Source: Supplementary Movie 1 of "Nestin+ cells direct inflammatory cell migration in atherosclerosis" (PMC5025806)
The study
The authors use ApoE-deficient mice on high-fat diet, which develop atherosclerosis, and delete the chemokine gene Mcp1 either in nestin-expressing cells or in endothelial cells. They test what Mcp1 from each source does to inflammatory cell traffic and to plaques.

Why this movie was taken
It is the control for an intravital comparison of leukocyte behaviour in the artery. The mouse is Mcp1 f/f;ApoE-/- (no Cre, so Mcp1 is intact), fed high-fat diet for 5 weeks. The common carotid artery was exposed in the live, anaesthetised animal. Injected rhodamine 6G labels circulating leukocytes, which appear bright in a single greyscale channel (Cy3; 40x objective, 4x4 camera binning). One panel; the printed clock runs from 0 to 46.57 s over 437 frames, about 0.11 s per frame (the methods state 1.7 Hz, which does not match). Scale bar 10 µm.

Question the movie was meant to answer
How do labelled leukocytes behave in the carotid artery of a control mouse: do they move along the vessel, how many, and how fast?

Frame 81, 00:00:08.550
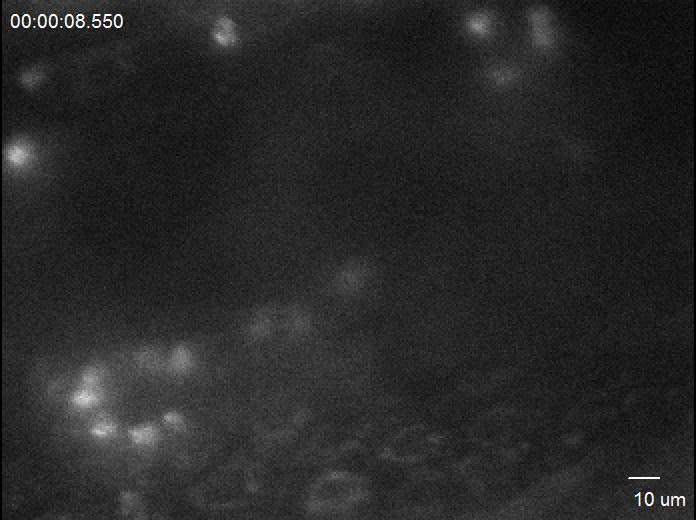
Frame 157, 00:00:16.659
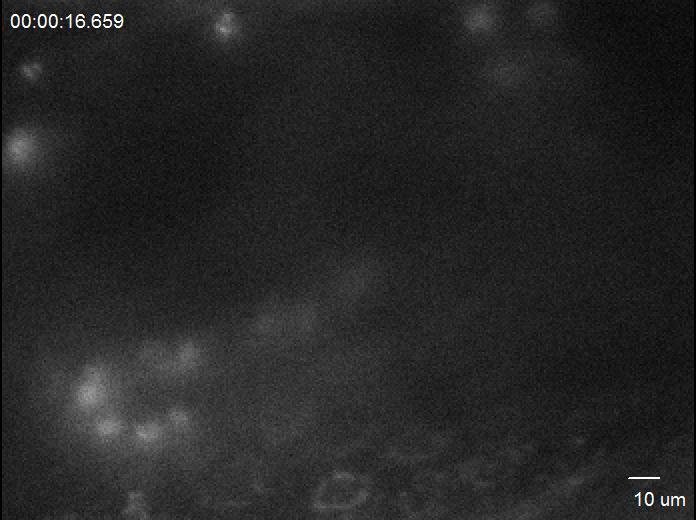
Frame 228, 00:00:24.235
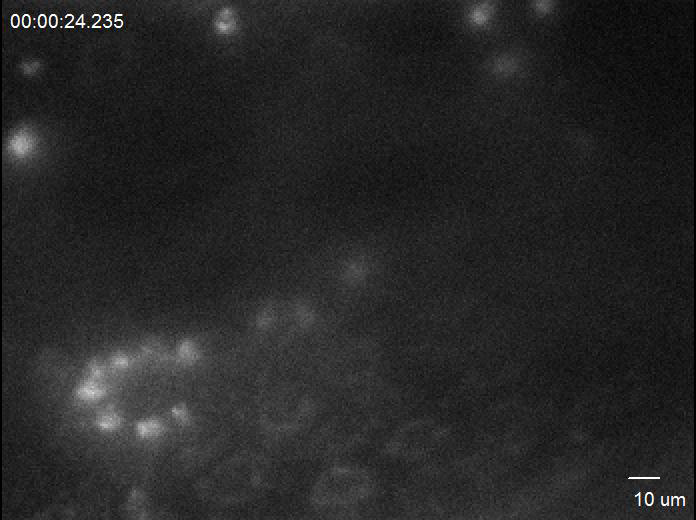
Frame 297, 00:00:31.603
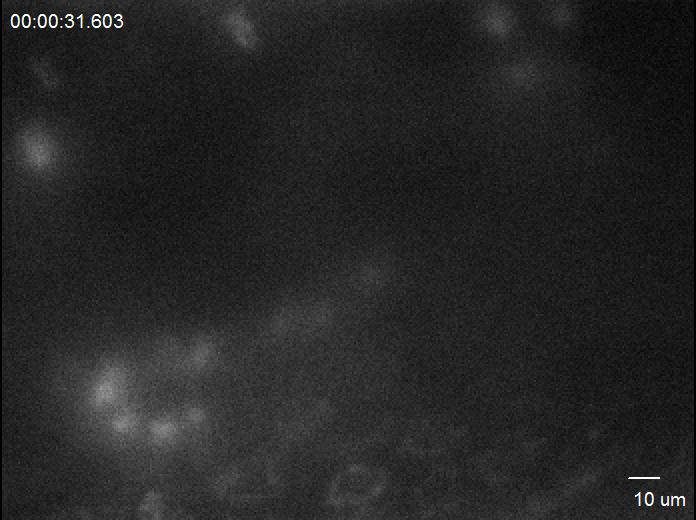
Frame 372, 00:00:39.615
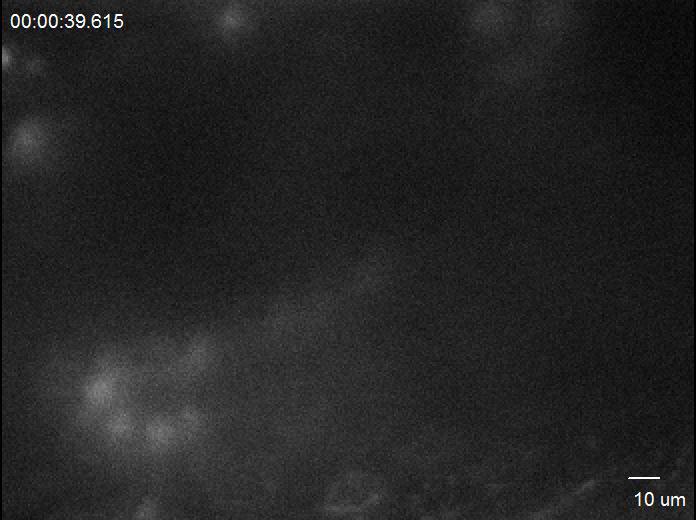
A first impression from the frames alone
One small patch of wall repeatedly stops leukocytes and then releases them. Seen: a compact bright cell sits beyond the cluster in frame 25 and is gone by frame 38. Another sits there in frame 262 and is gone by frame 275. A blurred one appears near the same place in the last frame. The notes add a halt near 29.4-30 s. By my rough reading of the scale bar, the separations are about 19, 25 and 30 µm, while the notes give 31-33 µm for the later ones, so the sites are near each other but not proven identical. Inference: this may be a local patch rich in selectin or VCAM-1, a cell junction, or a flow-stagnation point, where tethers form but do not mature into arrest. A place that catches cells without keeping them, beside a cluster that keeps them, suggests capture and arrest signals differ over tens of micrometres.

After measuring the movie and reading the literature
White blood cells pause briefly at nearby spots
In one artery, three white blood cells slowed almost to a stop within about 6-9 micrometres of each other and two were seen to leave, but others passed without stopping and similar pauses occur elsewhere and in the other movie, so this looks like ordinary rolling and capture.

What counts against the claim comes first. The frame 25 cell is not stopped; it travels 8-9 µm between two frames and leaves. Only three of about eleven cells seen in this lane halt, at least four cross within about 10 µm without stopping, and only two of the three halts end in a visible release. Where cells first slow, the second halt starts 8-9 µm from the first, about or above one cell width. The adhesion molecules proposed as the cause are not imaged, so mechanism is untested.

What is seen is still real. With frames locked to the arrested cells, whose scatter is 1.3 µm or less per axis, one cell rushes in at frame 255, creeps for about 1.5 s and is gone by frame 271 while the cluster is sharp. A second creeps at frames 276-282 and leaves at 283. A third is slow for only the last four frames, the final one blurred. Their median positions lie within 5.8 µm, and the first and third within 1.7 µm.

Is the spot special? The field shows a leukocyte only when it is slow and in focus, and such cells appear in few places: here, at the left edge, and most often at upper right, where about eight passages contain slow episodes. Scattered over a broad lane, three medians this close would be unlikely (0.006); against where cells are actually visible the chance is 0.05 to 0.12. I did not repeat this with onset positions, which would weaken it. The site was chosen after looking.

In the other movie, from the Mcp1-deleted animal, two successive cells pause at one wall point and move on, with no standing cluster beside them then. This gives mild support for favoured places, and counts against a need for neighbouring arrested cells. It is one field. Rollers there also advance mainly in one phase of the motion cycle, though registration is weakest in those frames.

I favour ordinary capture and slow rolling. The paper reports only rolling number and velocity. Rolling on ApoE-deficient aorta (PMC3132176), capture beside adherent neutrophils and sub-second to seconds-long tethers are already described. Left over is a loose recurrence of brief pauses, too few to establish a repeatedly used release site.

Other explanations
1. Stable local adhesive patch or junction (~10%). For: medians of 3 of 3 halts within 5.8 µm over ~19 s; A and C within 1.7 µm. Against: B starts up to ~9 µm away, at least 4 passers do not stop, n=3, site chosen post hoc, no adhesion marker.
2. Wake or secondary capture beside the arrested cluster (~12%). For: halts lie 22-28 µm from the brightest arrested cell; PMC3281875 describes capture downstream of an adherent neutrophil. Against: the halts lie mainly lateral to the cluster relative to leftward flow, and the movie 2 site has no standing cluster at frames 340-377.
3. Pulsatile gating (~3% as main cause). For: in movie 2 rollers advance most at the defocus frame (median 4 px against 0-1 px in the next frames). Against: registration is poorest there, halt A spans several focus minima (256, 259, 268), and it does not explain location.
4. Pure focus artefact or drift: rejected for A and B (absent from sharp registered frames straight afterwards); frame 437 is too blurred to use.
5. Frame 25 as a further halt: rejected.

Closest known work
Nearest: PMC3132176 (opened in passages), intravital capture and rolling in atherosclerotic ApoE-/- aorta, with primary capture counted and secondary capture low. Same: capture and rolling on diseased artery. Different: no repeat-halt site in the passages read. What is left as new is only the loose recurrence of brief pauses at one place.
PMC3281875 (opened in passages): tumour cells caught downstream of an adherent neutrophil in flow chambers; supports the wake rival, different cells and setting.
PMC3656870 (opened in passages): alpha4beta1/VCAM-1 tethers acting from 100 ms to a few seconds with MCP-1-stimulated monocyte-like cells; same time scale, in vitro, no site reuse.
PMC8230032 (opened in passages): review of neutrophil tethers and transient bonds.
PMC7548125 (opened in passages): endothelial selectin clustering needed for rolling; molecular-scale domains.
PMC8437435 (abstract only): junctional hotspots for transmigration, not catch-and-release.
Kunkel 1998 and Eriksson 2001 on secondary capture were seen only as references.

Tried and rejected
Tests the claim needs: (1) registration and halt mapping: run; medians pass, onsets of A and B do not. (2) Clustering against randomised positions: run as simple placements only; not run on true randomised roller paths, with onset positions, or in movie 2. (3) Labels for P-selectin, VCAM-1 or MCP-1 on the same wall: cannot be run on this file. (4) A movie long enough to see halt C end: not available.
Also: the first slow-run search missed fast entries and linking was redone. The first movie 2 registration returned nothing and was replaced. Movie 2 tracks at (296,219), (347,130), (376,375) and (153,232) are fixed or standing objects and were ignored. Positive control: arrested cells recovered in 142-210 of 212 late frames. Searches found no same-site catch-and-release study in arteries, open-access titles and abstracts only.

